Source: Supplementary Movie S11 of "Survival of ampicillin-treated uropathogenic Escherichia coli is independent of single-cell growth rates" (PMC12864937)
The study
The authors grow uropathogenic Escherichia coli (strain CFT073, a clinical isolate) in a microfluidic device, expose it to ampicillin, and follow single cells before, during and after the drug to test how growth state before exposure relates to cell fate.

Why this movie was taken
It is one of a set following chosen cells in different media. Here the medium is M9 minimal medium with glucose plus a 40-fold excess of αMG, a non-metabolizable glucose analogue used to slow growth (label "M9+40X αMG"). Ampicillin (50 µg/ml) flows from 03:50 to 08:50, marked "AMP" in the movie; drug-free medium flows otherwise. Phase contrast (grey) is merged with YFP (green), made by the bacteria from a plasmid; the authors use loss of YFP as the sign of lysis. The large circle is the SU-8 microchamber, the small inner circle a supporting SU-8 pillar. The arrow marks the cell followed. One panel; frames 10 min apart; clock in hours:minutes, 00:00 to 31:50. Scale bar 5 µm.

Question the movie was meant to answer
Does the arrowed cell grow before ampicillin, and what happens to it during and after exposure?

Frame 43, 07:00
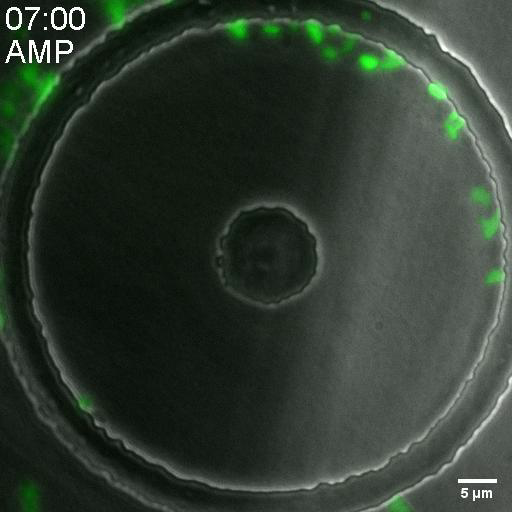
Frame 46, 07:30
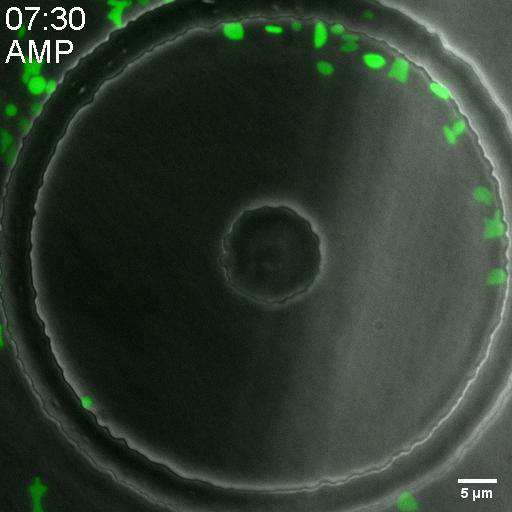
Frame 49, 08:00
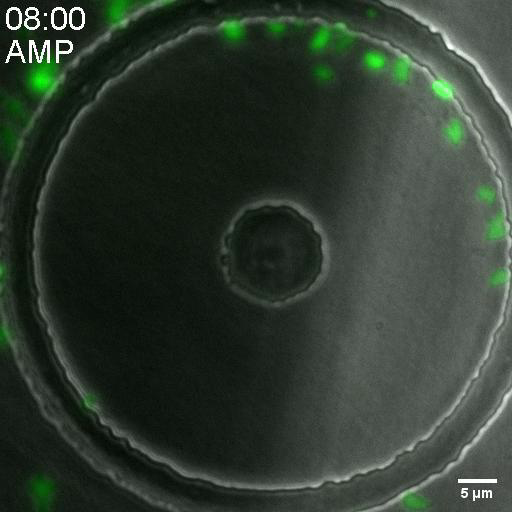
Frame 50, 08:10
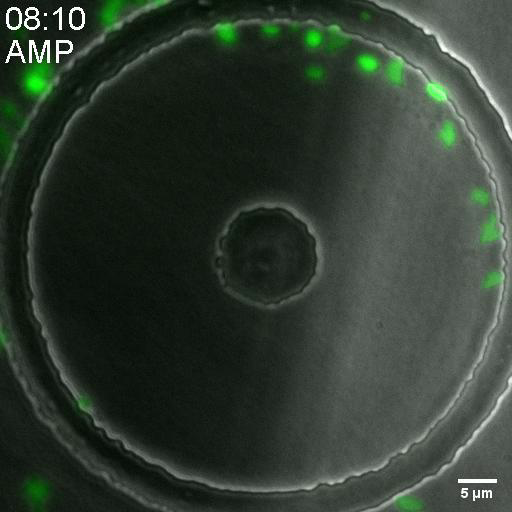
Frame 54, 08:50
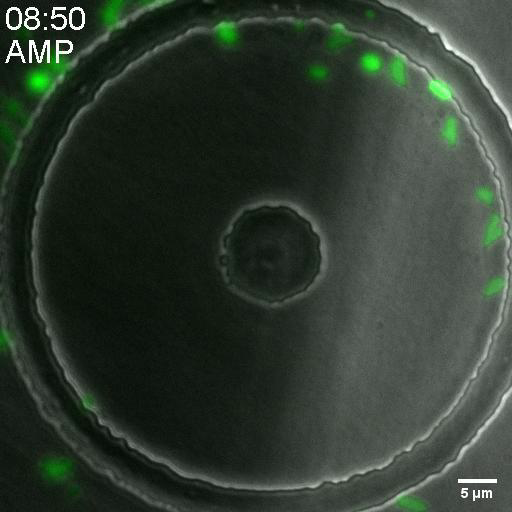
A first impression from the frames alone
A cell with no measurable growth loses all its YFP in the last ten minutes of ampicillin, without swelling first. The frames show a rod about 2 µm long that did not lengthen or divide before the drug. It keeps its size and YFP for nearly five hours of exposure, then has no YFP between 08:40 and 08:50. Beta-lactam killing generally scales with growth, so this cell should have been protected. Growing cells here bulged or became misshapen first; this one did not at 10-min sampling. I infer that slow wall turnover without net growth may suffice for delayed lysis, or that the cell resumed wall synthesis late, or that it was simply washed off.

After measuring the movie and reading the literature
Non-growing bacterium probably bursts late during ampicillin
One bacterium that was not growing kept its rod shape and fluorescence through almost five hours of ampicillin and then lost its fluorescence within one 10-minute frame, most likely by bursting, which is the event the authors made this movie to show.

The key tests that could not be run come first: the movie has no membrane dye, no no-drug control and no measure of wall synthesis. The phase image shows no clear remnant where the cell was. So the loss is seen, lysis is inferred, and mechanism is untested. All of this is one cell here and one in S4.

The observation holds. The arrowed cell stays about 2 µm long before ampicillin (1.94 µm at frame 2, 2.02 at frame 23), and its YFP is flat while its neighbour divides. At 07:30, the last sharp frame before the loss, it is still a narrow rod, no longer or wider than before drug. Its YFP slips 14% from frame 41 to 53, then falls from 21.4k to 2.0k between 08:40 and 08:50, with neighbours unchanged and no gain elsewhere in the chamber.

'Without swelling' must be softened. Over frames 41-53 the width shows no sustained rise, but in the last frame it grew 14% when neighbours changed by -5 to +5%. The cell had been as wide at frame 49 and narrowed again, so this may be scatter; it may also be the start of swelling. Published bulging takes minutes, so 10-minute frames can miss it.

Identity is about 85%: the cell touches siblings in frames 27-33 and a cell of similar YFP vanishes at frame 33.

Lysis is the best explanation. In S4 a non-growing rod loses YFP in one interval and leaves a dark remnant, which detachment would not. Abruptness itself is ordinary: other cells, including a swollen one, vanish as fast. In S9, same medium, a non-growing rod keeps its shape and survives, so shape does not predict fate.

The first reader's premise, that this cell should have been protected, is what the paper tests: 71.4% of non-growing cells lysed in M9, but 74.3% survived in the analogue medium. This cell therefore belongs to the minority there. Late awakening is the paper's commonest route in M9 (~89%; 8.1% lyse without elongation); I saw no lengthening by 07:30.

The event is the stated subject of the caption. Figs 1-4 were opened; the images of Figs S7 and S8 could not be, only their legends. Outside the source, the nearest paper opened reports ampicillin killing of non-growing or slow-growing E. coli by membrane disruption. What remains new is a shape detail in one cell. Real, already reported, low interest.

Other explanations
1. Late resumption of growth, then lysis. For: Fig S8 legend, M9: ~89% of non-growing cells that lyse begin growing during the drug, 8.1% lyse without elongation. Against: no lengthening by 07:30 and no sustained length trend in frames 41-53 (2.3-2.7 µm, blurred). Synthesis without elongation is not excluded. About 20% as the route within lysis.
2. Tracking swap in frames 27-33. For: a 23k loss at frame 33 matches the arrowed cell's amount. Against: compact bright spot, thin-rod form, survivor's YFP. About 15%.
3. Detachment. For: no clear remnant in S11. Against: confined chamber, no displaced cell, remnant in S4. About 7%.
4. Swelling missed or just beginning. For: width +14% in the last frame; bulge-to-lysis takes minutes. Against: same width seen at frame 49 and reversed. Not excluded.
5. Focus, bleaching or display. Against: neighbours unchanged at the loss. Under 2%.

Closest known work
Nearest: PMC12864937 (source, opened): same cell, same event, same conclusion. What is left as new is only the shape detail (no marked swelling) in aMG, on 1 cell. Nearest outside it: PMC9927147 (passages opened): stationary-phase E. coli in a mother machine; concludes ampicillin above MIC kills non-growing or slow-growing cells by membrane disruption, and that cells lysed above MIC elongated less. Same: killing with little growth. Differs: strain, LB, dye readout; it attributes lysis to growing cells. PMC12074638 (passages opened): histories of growing and non-growing ampicillin persisters in MG1655; about survivors. PMC8372035 (passages opened): growing E. coli bulge, swell over minutes, then lyse. PMC10333910 (abstract only): growth and killing rates correlate linearly in populations.

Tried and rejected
First crops missed the cell. Whole-image phase correlation was unreliable and replaced by pillar matching. Focus, bleaching and displacement were rejected for the loss at frame 54. Tracking swap: disfavoured, not excluded. Abruptness as special to this cell: rejected, the detector flags other one-frame losses, 25 entries in all including some outside the chamber, one being a swollen neighbour at frame 52. Swelling test with neighbours: no sustained change, but an unmatched 14% in the last frame; the intended positive control lost its window after lysis and two reference boxes jumped, so only their stable stretches are used. S10 cell could not be tracked.

